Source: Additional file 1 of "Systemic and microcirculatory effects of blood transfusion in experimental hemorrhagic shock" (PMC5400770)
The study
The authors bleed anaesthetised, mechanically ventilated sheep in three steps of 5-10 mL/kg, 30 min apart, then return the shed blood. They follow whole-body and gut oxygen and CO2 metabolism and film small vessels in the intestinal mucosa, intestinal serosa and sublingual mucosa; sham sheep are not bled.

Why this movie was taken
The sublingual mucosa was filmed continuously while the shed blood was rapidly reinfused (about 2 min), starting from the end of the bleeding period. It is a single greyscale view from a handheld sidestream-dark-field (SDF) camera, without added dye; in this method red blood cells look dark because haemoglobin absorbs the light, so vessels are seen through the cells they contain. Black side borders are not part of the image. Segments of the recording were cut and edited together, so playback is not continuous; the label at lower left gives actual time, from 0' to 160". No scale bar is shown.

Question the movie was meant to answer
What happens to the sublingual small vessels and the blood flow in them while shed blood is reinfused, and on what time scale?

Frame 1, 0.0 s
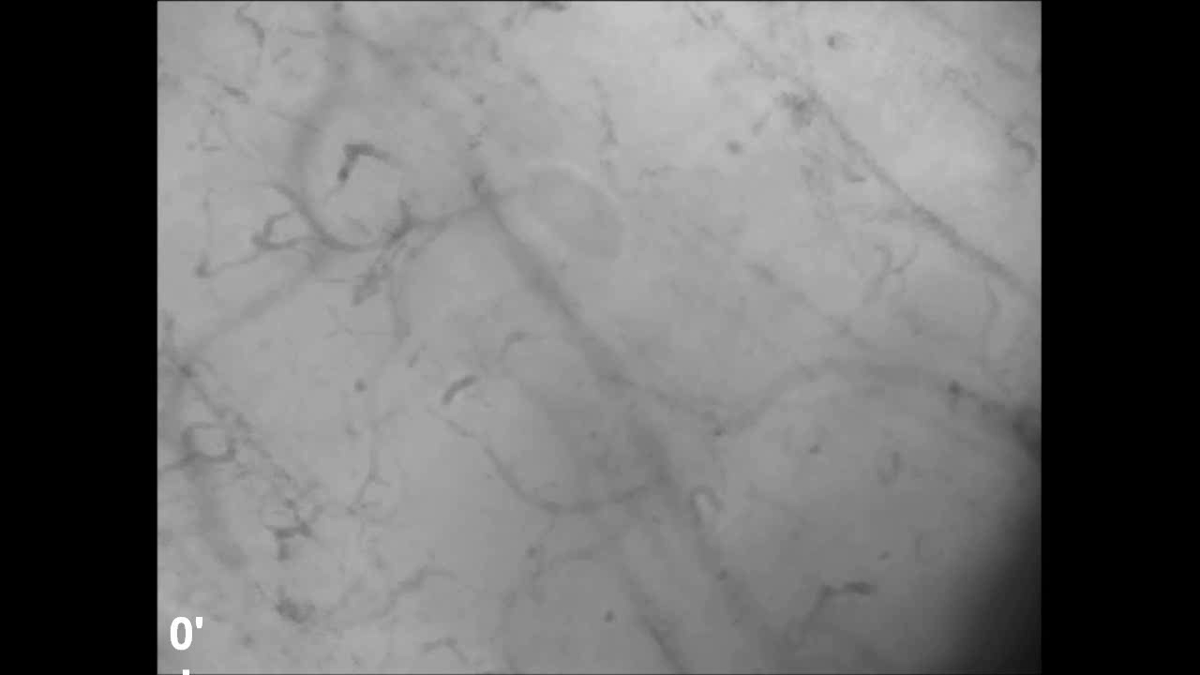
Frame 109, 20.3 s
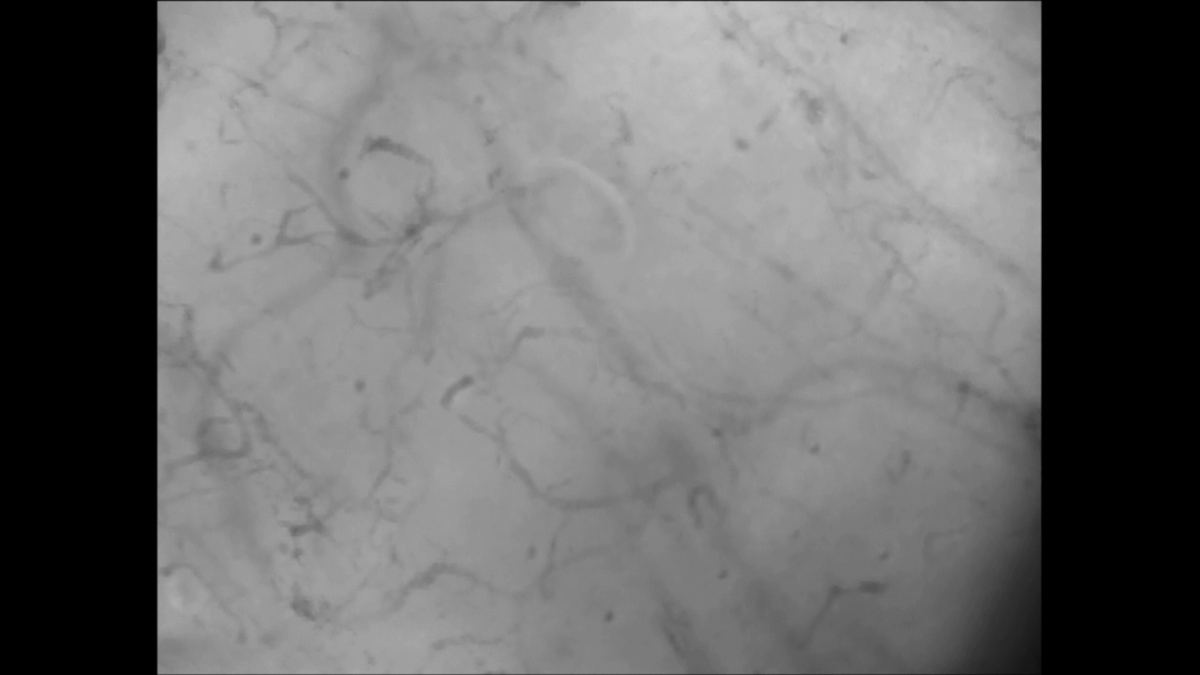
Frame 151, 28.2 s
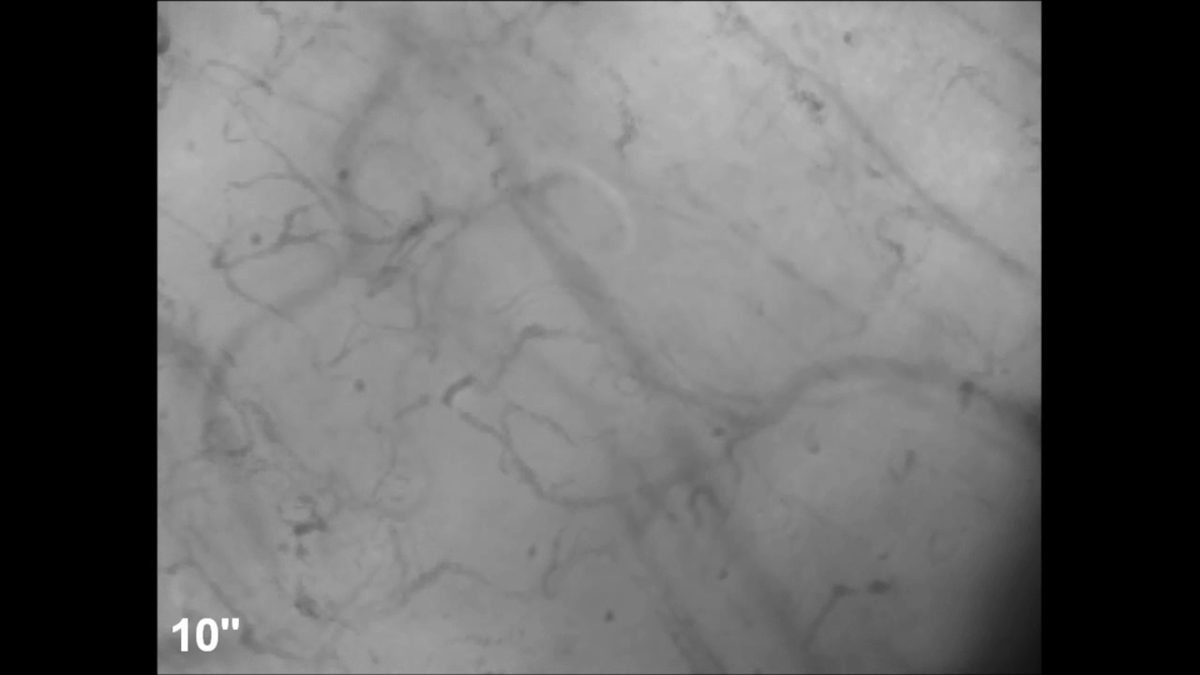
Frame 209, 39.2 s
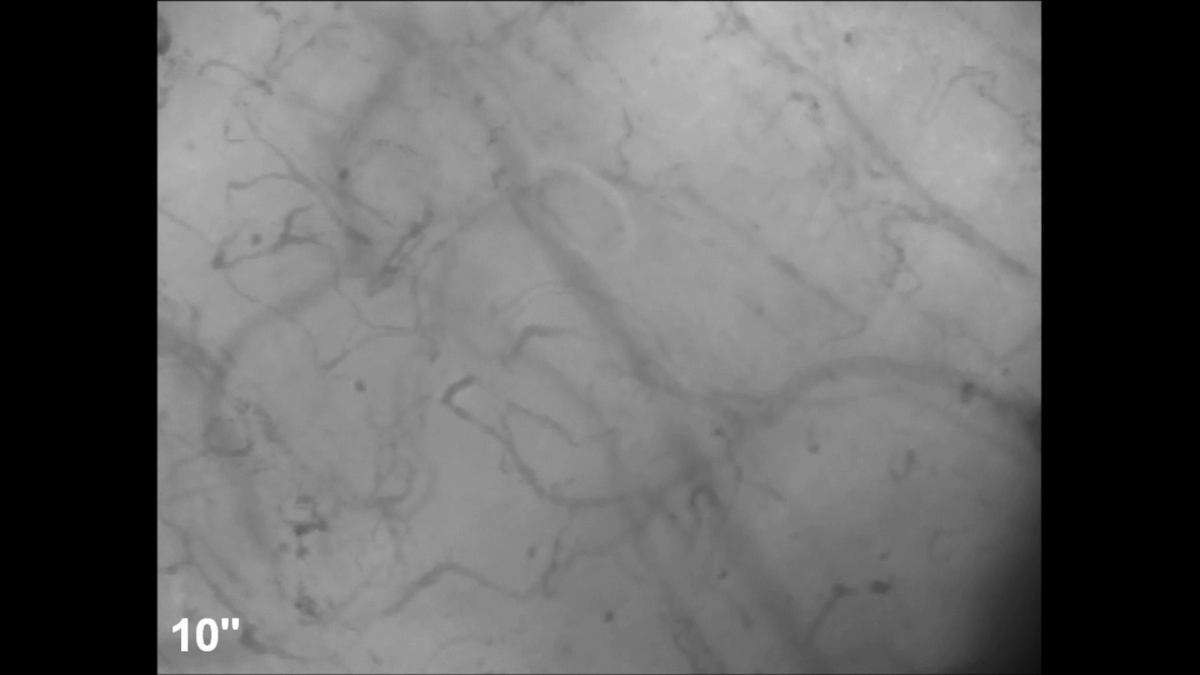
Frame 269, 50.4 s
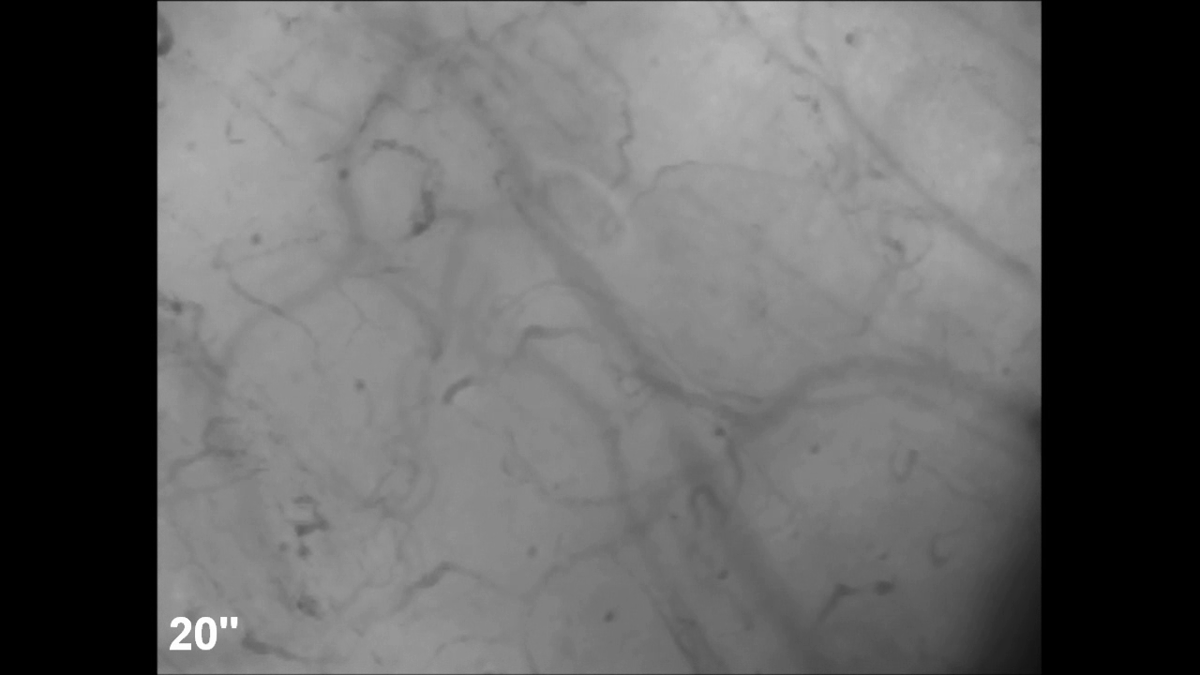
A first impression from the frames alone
A dense, nearly stationary red-cell column tightens into a blob, disappears, and is replaced by a thin, even column in the same place. From 0 to about 50 s this segment is one of the darkest small structures in the bed. It ends in a blob that looks rounder and more separate by 39-50 s. At the 30-second label (54.8-61.7 s) it is almost invisible. From 62.9 s a thinner, more even column lies along the same path and persists. A plausible reading is that packed, stagnant cells were cleared between the 20- and 30-second labels and the vessel was then resupplied at lower cell density. If so, stasis in this vessel was reversible and its clearing is timed to within one cut. The general notes mention only that clumps in this area disappeared. The loss falls at a cut and flow was not seen.

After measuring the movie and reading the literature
A stuck red-cell plug clears during blood return
In one sublingual microvessel of a bled sheep, a dark, almost motionless column, probably packed red cells, crept slightly and shortened, was gone by the 30-second label of blood return, and was replaced in the same channel by a thinner, paler column.

What could not be tested comes first: the clearing falls in an edit, cells could not be tracked before or after it, and there is no movie of an animal without reinfusion. Everything below rests on one vessel in one sheep.

Bleeding slows the smallest vessels until some stop. In a V-shaped vessel below the arched trunk, the first reader saw a dark column tighten, vanish and be replaced by a thinner one. The pixels confirm this.

The column belongs to the tissue: it slides with the vessel's bend and a neighbouring loop, while dots on the optics stay put. It was nearly still, not wholly still. During the uncut 0' clip its rear crept about 6 px and its front about 3 px; within the later two clips it hardly moved. Over the three clips its half-maximum length fell from 24 to 19 to 16 px, while its summed optical density stayed within about 10%. Most of that shortening lies across cuts.

In the first frames labelled 30" its density is 10, against 52 just before; later in that clip it is 7. A faint broken line remains, so the vessel was not lost from view. By the 40" label a column is back on the same path, narrower (7 against 10-12 px) and about half as dense at its peak.

Defocus cannot explain the loss. Blurring the earlier image enough to erase the column removes at least four fifths of fine detail nearby; across the real cut, six neighbouring regions kept 95-144%. A local change of depth or probe pressure is harder to dismiss, because tissue was sliding under the probe and one nearby loop faded.

Is it alone? Of 12 other tissue-moving dark structures, 8 lost at least half their peak by the 30" label, at different labels; 0 of 6 fixed marks did. Four did not follow, and two grew darker until 40". Some upper-left structures faded together and may reflect local imaging change. None was tested for shortening.

One part of the first reading must be narrowed. Density along the whole path was 129 before, 91 at 40", and 127-128 at 160". The return at lower density is local and temporary.

The best account is therefore that a near-static red-cell column was cleared between the 20" and 30" clips and the channel refilled. Flushing by returning flow is inferred. The paper scores stopped flow and reports recovery by 2 minutes (Fig. 6), without this sequence. Reversible stopping of red cells in single capillaries is known elsewhere. What is left is a timed example, with shortening before release as its least ordinary part.

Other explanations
Global defocus: excluded by the blur simulation, about 2%. The fixed dots are on the optics and do NOT test tissue focus; they test only encoding and gain.
Local depth or probe-pressure change: tissue slid about 25 px before and during these frames, and C-loop and left loop lost slight detail (0.95, 0.97). The thin vessel stays visible in place and its nearest capillaries gain detail (1.22). Pressure release could also free trapped cells. Not excluded, about 15%.
Brightness change: the image darkens at the cut; log ratios remove gain, and an offset should not cause a five-fold local loss while neighbours gain contrast (inference). About 2%.
Vessel end dives, so light passes along it and it looks dark: a mildly dark end is also seen later. Likely contributor (35%); alone it does not explain creep and five-fold loss (5%).
Debris or extravasated cells: it moves with tissue and clears, about 2%.
White cells or platelets in the plug: invisible to SDF, untested, about 15% as contributor.
Ordinary intermittent flow, unrelated to reinfusion: one event without a no-infusion control cannot exclude it, about 15%.

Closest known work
Nearest opened: PMC13681361 (passages), review of capillary stalling in brain: focal, potentially reversible stops of red-cell transit lasting seconds to minutes, including trapped cells with plasma flow. Same kind of event; organ, cause and method differ.
PMC5400770 (source, passages and Figs 4, 6): same experiment, population recovery by 2 min; no plug.
PMC5392510 (passages), pig hemorrhage and retransfusion: flow by microspheres recovers; no vessel imaging.
PMC4796857 and PMC4298674: search abstracts only, not opened; group-level SDF in bled sheep and in patients given fluid.
Left as new: the single-vessel timing (gone between 20" and 30" labels) and the shortening before loss. Eight searches, open-access titles and abstracts only, so absence is weak evidence.

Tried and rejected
Phase-correlation registration was misled by fixed dots; bend tracking was used. Cell-velocity cross-correlation: no clear peak in any clip, no positive control, so neither stasis nor flow is claimed from it. Motion spectra did not yield a usable heart or ventilator rhythm, so playback rate is not converted to um/s. 2D moments after frame 215 are contaminated by the bend (axial SD jumps to 8.9-10.2). Fixed dots as a tissue-focus control: withdrawn. Persistent lower cell density: rejected by whole-path OD at 160". The claim in my first draft that seven searches were made is corrected to eight. The census in a check uses a fixed window of ±8 px while tissue drifts, so it is approximate; I checked it against the picture sheet.

